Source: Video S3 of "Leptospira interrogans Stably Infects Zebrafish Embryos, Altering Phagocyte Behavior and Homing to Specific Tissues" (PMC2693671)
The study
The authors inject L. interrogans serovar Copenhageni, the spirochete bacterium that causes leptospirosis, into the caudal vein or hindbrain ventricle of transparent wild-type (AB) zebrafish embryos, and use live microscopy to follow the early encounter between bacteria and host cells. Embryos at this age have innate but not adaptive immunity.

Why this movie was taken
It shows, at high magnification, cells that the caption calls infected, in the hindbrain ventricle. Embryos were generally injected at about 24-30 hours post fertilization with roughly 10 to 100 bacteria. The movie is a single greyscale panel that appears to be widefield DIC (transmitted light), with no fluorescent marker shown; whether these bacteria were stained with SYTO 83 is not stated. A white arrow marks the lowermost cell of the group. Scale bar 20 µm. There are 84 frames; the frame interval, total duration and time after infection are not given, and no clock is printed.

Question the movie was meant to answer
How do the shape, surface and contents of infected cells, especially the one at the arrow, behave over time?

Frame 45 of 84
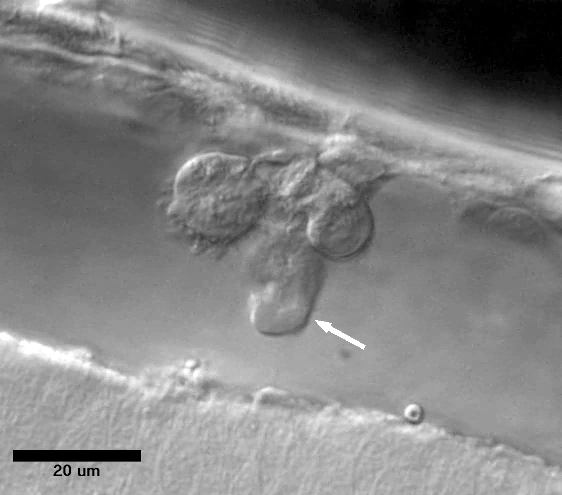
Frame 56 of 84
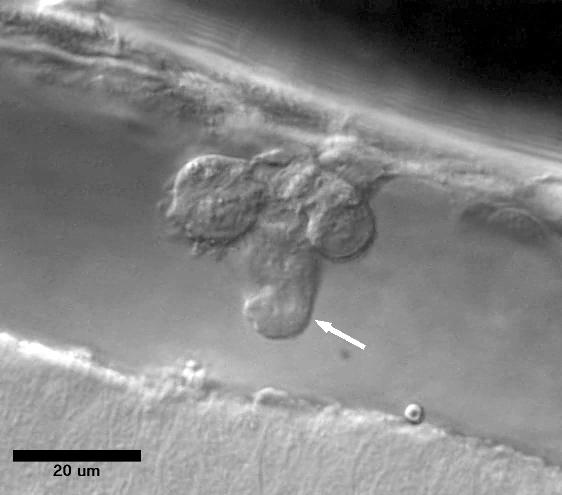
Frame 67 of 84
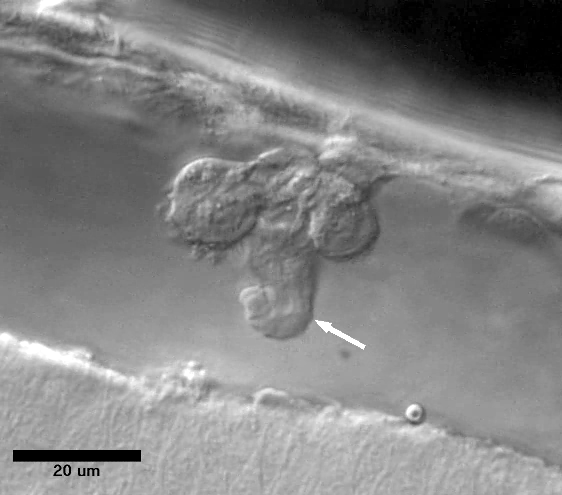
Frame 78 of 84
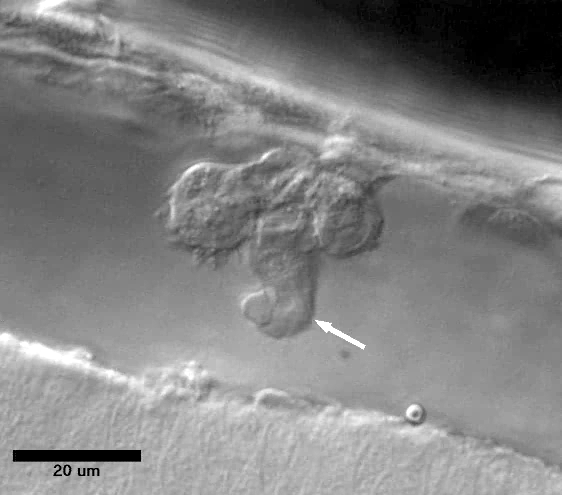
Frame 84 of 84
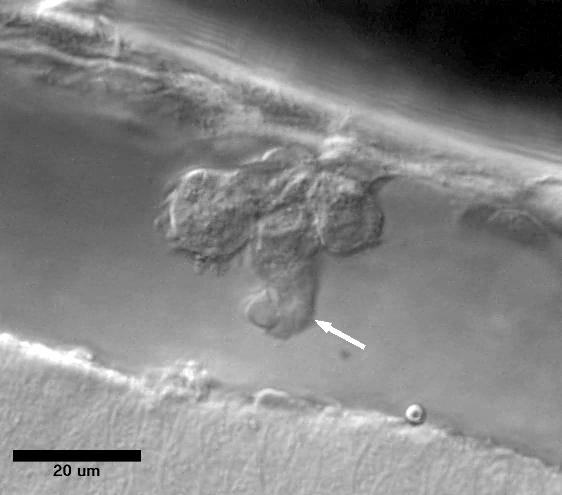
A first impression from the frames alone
A ring-like curled lobe becomes a clear compartment with a sharp inner boundary. Seen: a knobby lobe becomes a raised ring-like form about 5 µm across (frames 65-67). It smooths by frames 72-76, gains a thin curved boundary toward the cytoplasm, then draws slightly inward with a fainter outer wall (frames 81-84). Inference: a macropinocytic or phagocytic cup that closed, a bleb with old cortex at its base that is being retracted, or a vacuole at the surface. The inward step with a rim left outside is what would be expected if a large vacuole settled into the cell, but closure is not visible and the tip also loses focus. If it is a large fluid vacuole, it would suggest fluid-phase uptake as a possible route for an extremely thin spirochete.

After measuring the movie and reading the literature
A cell's "clear compartment" is probably a bleb
In one infected zebrafish cell, a rounded lobe that looks like a fluid-filled compartment is better explained as a solid bulge that pushes out and partly pulls back, which fits the blebbing the authors already describe for this cell.

The first reader saw a lobe on the arrowed cell become ring-like, then a "clear compartment" with a sharp inner boundary, and suspected a large vacuole and so fluid uptake. This is one event in one cell. The tests that would settle it (membrane marker, fluid tracer, z-stack, clock) cannot be run on this movie.

The shape change is real. A knobby flank lobe is ring-like in frames 64-72, smoother by 74-78, and sharply edged on its lower right in 78-84. Its outer edge reaches furthest out near frame 68, then draws back about 1.9 µm by frame 84. Drift is about 0.3 µm on each axis, and no frames repeat.

The evidence on contents is mixed early and clearer late. DIC shading shows whether an object is optically denser or thinner than its surroundings. In frames 64-73, 10 of 21 frames, the lobe's cell-facing margin is bright at 30°, as for a vacuole wall or a cleft beside a fold; this goes against a simple solid lobe. In 76-84, when a closed compartment should be clearest, the same margin is dark at all three angles tested in 9 of 9 frames, as for a dense lobe. Integrating the image gives a rough map of optical thickness. The lobe core exceeds five body sites in 21 of 21 frames at three shear angles, and it was already this high in frames 60-62. The map detects a real pit between cells and synthetic hollows. It is uneven, however, and a shallow or small pocket would escape it. A large fluid-filled vacuole is therefore unlikely, not impossible.

The best reading, about 75%, is a cytoplasm-like bleb or blunt lobe that extends, rounds up and partly retracts. That the inner line is its neck is inferred. The faint outer rim in the last frames coincides with loss of fine detail at the tip while fixed tissue stays sharp. Whether pressure, actin growth, infection or cell death drives the lobe is untested.

The source paper already names the behaviour: occasional membrane blebbing in Video S3, with the lowermost cell blebbing "similar to that seen during apoptosis", and relatively rare. Figures 1 and 2 do not show it. Growth and retraction are ordinary for blebs, and zebrafish germ-cell blebs fill with cytoplasm. Fluid uptake by zebrafish phagocytes is known from tracers, but nothing here demonstrates it. None of the other four movies showed the sequence at the frames sampled, and there is no uninfected control. Only measured detail is new, so interest is low.

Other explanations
1. Ruffle or lamellar fold seen face-on, without bleb mechanics: about 12%. For: folds and knobs in frames 50-62, double contour in 64-72, cleft-like bright margin in 64-73. Against: it becomes smooth and round before drawing back.
2. Macropinocytic or phagocytic cup, or fluid vacuole: about 8%. For: ring-like outline; bright cell-facing margin at 30° in 10 of 21 frames. Against: that margin is dark in 9 of 9 frames 76-84, when a closed compartment should be clearest; core thickness stays near 400; no closure seen. A small or shallow pocket is not excluded.
3. Phagocytosed solid body: about 3%. For: compact and optically dense. Against: it arises from an existing flank protrusion.
4. Focus or compression artefact alone: under 2% for the lobe, which persists over 20 frames beside steady tissue; likely for the faint outer rim in 81-84.

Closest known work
Nearest: PMC2693671 (opened), the same cell and movie, called blebbing. Left as new: only the measured extension and retraction of one lobe and the optical-thickness ranking, which are detail and not a finding.
PMC3989058 (opened by search terms): bleb growth and retraction; same cycle, other cells.
PMC6391022 (opened by search terms): zebrafish germ-cell blebs fill with cytoplasm; same organism, different cell type, fluorescent.
PMC8355319 (opened by search terms): macropinosomes from ruffle collisions in mouse macrophages; spherical forms can collapse back when sealing is blocked, a treatment not used here.
PMC2629567 (opened by search terms): fluid-phase uptake in zebrafish kidney phagocytes by tracer; no Leptospira, no such image.
PMC9310662 (opened by search terms): Leptospira entry into cultured human and mouse macrophages; it cites the source paper.
PMC4632591 (abstract opening only): model of bleb retraction.

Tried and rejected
Large vacuole: made unlikely by optical thickness (21 of 21 frames) and margin polarity in 76-84 (9 of 9), with a real pit and synthetic hollows as controls; polarity in 64-73 does not reject it. Drift: too small. Duplicate or spliced frames: none. Core against rim: too weak alone, since a 50-unit hollow still passes. A first integration included the drawn arrow and streaked; repeated with the arrow masked. Comparison with a single body site was replaced by five sites. Lobe centres were placed by eye. Separating bleb from ruffle by speed: impossible without a frame interval.

